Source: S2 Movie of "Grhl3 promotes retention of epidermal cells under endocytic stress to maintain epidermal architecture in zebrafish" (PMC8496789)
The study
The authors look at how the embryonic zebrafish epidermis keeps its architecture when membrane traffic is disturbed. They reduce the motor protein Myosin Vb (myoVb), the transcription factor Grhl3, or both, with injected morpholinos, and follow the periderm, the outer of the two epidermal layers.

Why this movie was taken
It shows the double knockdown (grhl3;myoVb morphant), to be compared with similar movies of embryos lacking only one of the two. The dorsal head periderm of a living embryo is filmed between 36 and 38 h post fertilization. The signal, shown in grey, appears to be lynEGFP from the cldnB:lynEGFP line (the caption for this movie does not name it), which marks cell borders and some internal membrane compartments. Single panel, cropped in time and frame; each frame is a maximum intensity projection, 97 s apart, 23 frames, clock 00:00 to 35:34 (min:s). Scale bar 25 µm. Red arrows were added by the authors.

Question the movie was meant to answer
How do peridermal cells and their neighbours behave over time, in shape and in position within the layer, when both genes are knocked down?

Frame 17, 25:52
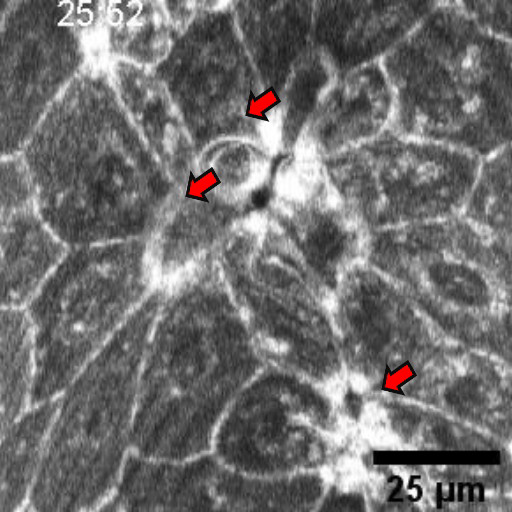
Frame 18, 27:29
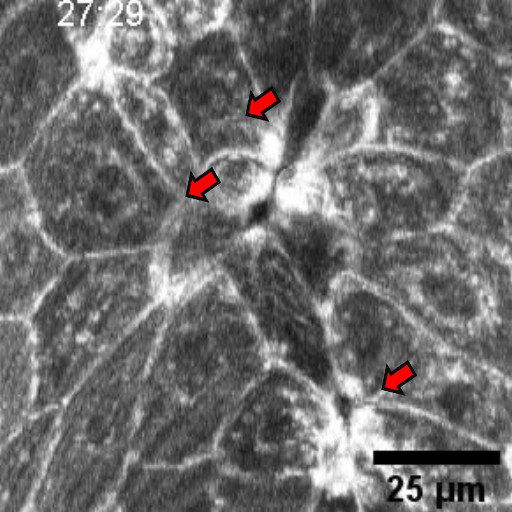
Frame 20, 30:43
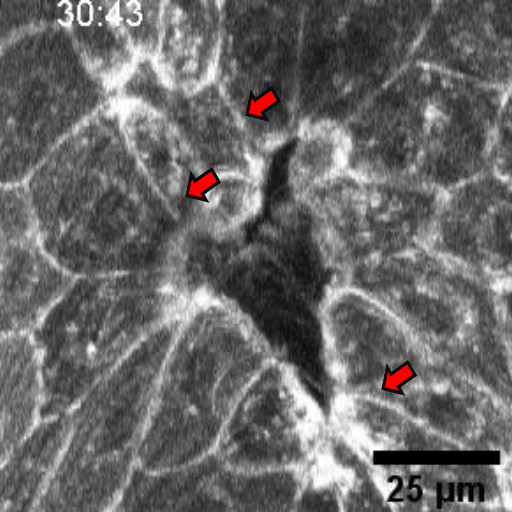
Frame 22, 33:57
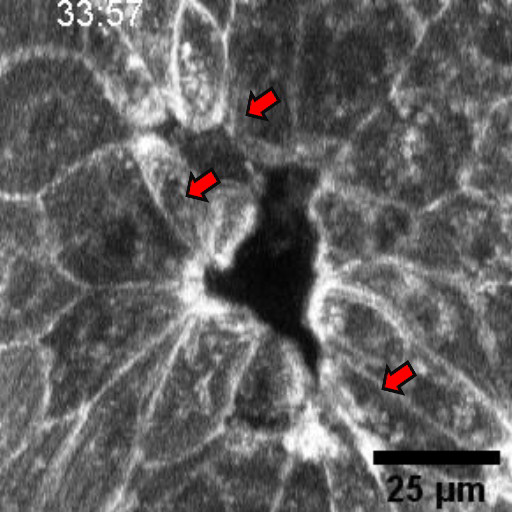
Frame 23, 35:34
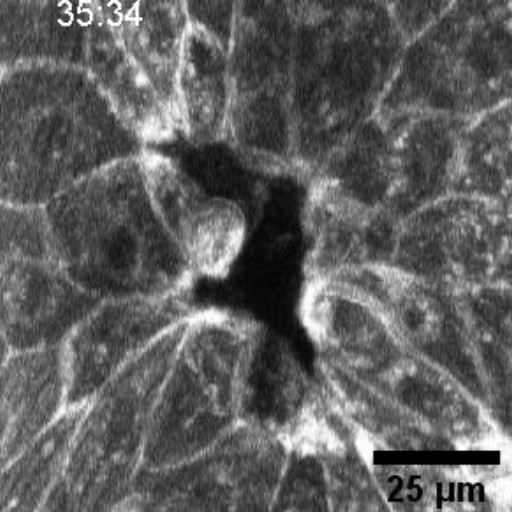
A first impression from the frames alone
Some peridermal cells fade before they disappear, without first forming a compact plug, unlike those that contract and brighten first. Seen: the bridging cell and the adjoining cell lose about 30% of their signal in one interval (27:29) and fall to a little over half of that by 30:43, while distant cells hold theirs. Their area then becomes as dark as the outside. The cell between the upper arrows (frames 21-23) and part of a cell beside the second focus (frame 23) repeat this. The broad cell and the first vesicle-laden cell instead shrink and brighten first. Inference: two routes of loss may coexist, active extrusion and a membrane-failing route (lysis, thinning, tearing). If so, rounding is not required for a cell to leave this sheet. Tilting or sinking out of the projected planes remains possible.

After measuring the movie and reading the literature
Skin cells fade together as a hole opens
In one movie of zebrafish embryonic skin with two genes knocked down, five outer skin cells beside extruding cells faded and a black hole opened, but one of them had first shrunk and brightened and another had first shrunk by nearly half, so two separate ways of leaving the skin are not shown.

The first reader saw some periderm cells dim and vanish without forming a compact plug, and suggested a membrane-failing route of loss beside active extrusion. The mechanism cannot be tested here: only projections exist, stack depth is unknown, and there is no cytosolic or dead-cell marker.

The dimming itself is genuine, in 5 of 5 cells followed in this one embryo. The bridging cell drops 29% in one 97 s interval (median 101 to 72, frames 17-18), reaches 38 by frame 20 and near background by frame 22. Far regions barely change between frames 17 and 20, so bleaching or gain is excluded for that drop. Afterwards three of four far regions also lose signal and the field is moving, so the two late examples are weaker.

The contrast with contracting cells fails in both cells whose area was measured. The bridging cell lost about 47% of its projected area, 773 to 411 um2, before it faded; it narrowed, by eye without rounding. The broad cell, offered as the opposite type, shrank from about 1130 to 275 um2, brightened from 98 to 172, then faded and joined the hole. One cell can therefore pass through both behaviours, and five cells are too few to sort into classes.

Three of the five cells are contiguous and open into one hole. A border between two of them stays crisp until signal has roughly halved. The fade is graded along the bridging cell in frames 18 and 19 but not in frame 20. I infer, at about 50%, that a patch drawn out between two foci comes away or tears. Lysis in place, sinking, and clipping by embryo movement remain open; the lack of blur fits detachment no better than clipping.

S3, the second extrusion movie of this genotype, has one sharp-edged patch that fades to black, but it starts bright. S4, S5 and S8 show no opening. Control S6 gave dark areas that I did not inspect, so absence in the control is not established.

The paper describes rounding followed by a cascade of extrusion and plots circularity for four extruding cells per genotype. In what I read and the figures opened (5, 6, S3, S4) it does not mention fading, tearing or loss of unrounded cells; Figs 4 and 7 were not opened. The nearest known case that I opened is the ruptured, sloughing periderm of epcam mutants; grhl3 loss weakens this layer earlier. What is left as new is the order of events in one embryo. A separate route of cell loss is not demonstrated.

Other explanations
1. Membrane failure in place (about 20%). For: signal falls to background, no remnant ball is seen. Against: border and interior dim in proportion and no fragments are clear. Trypan-blue counting of shed cells does not tell lysis within the sheet. Untested.
2. Basal sinking (about 15%). For: 0-2 delaminations per movie at 50-53 hpf. Against: several neighbours at once and nothing seen below; but the hole floor is near background, so the layer below is not recorded and this is weak evidence.
3. Embryo rolling or focus drift clipping the top of the stack (about 15%). For: shifts of 10-20 px per frame after frame 10, and three of four far regions fall after frame 20; unblurred dimming would fit clipping. Against: rims stay sharp and bright and far regions hold through frames 17-20. Stack depth unknown.
4. Two distinct routes of loss: not separated. The broad cell does both and the bridging cell contracts first; five cells are too few to sort into classes.

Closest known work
Nearest: PMC2700972 (opened in passages): epcam mutants with reduced E-cadherin in the outer layer show a ruptured EVL/periderm, rounded and piled-up cells, and sloughed cells in the chorion. Same: failure and loss of a poorly adherent outer layer. Different: gene, and no fade-before-hole sequence in what I read. What is left as new is only that sequence, in one embryo.
PMC8496789 (source, opened in passages): same movie, described as a cascade of extrusion; fade and hole not described in what I read.
PMC5730563 (opened in passages): grhl3 deletion, EVL weakening and embryo rupture before gastrulation; much earlier stage.
PMC10328535 (opened in passages): single periderm cells extruded apically, basally or both after inflammasome activation, some lysing after extrusion; different trigger.
PMC4169241 (not opened): myosin Vb and periderm cell size.

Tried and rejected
Whole-field bleaching or gain change: rejected for frames 17-20 only. Saturation: at most 0.4% of pixels. Lateral blur: no fall in border or texture contrast, but the texture measure rises as signal falls, perhaps from noise, so defocus is weakened and not excluded. Two clean classes: not supported. First drift script failed, replaced in a check. S4 cell beside the cluster: disc about 124 to 92 and back to 130, not lost. S6 dark areas not inspected. S1 and S7 not opened. Not measured: circularity, area of three faded cells, overlap of hole with lost cells.

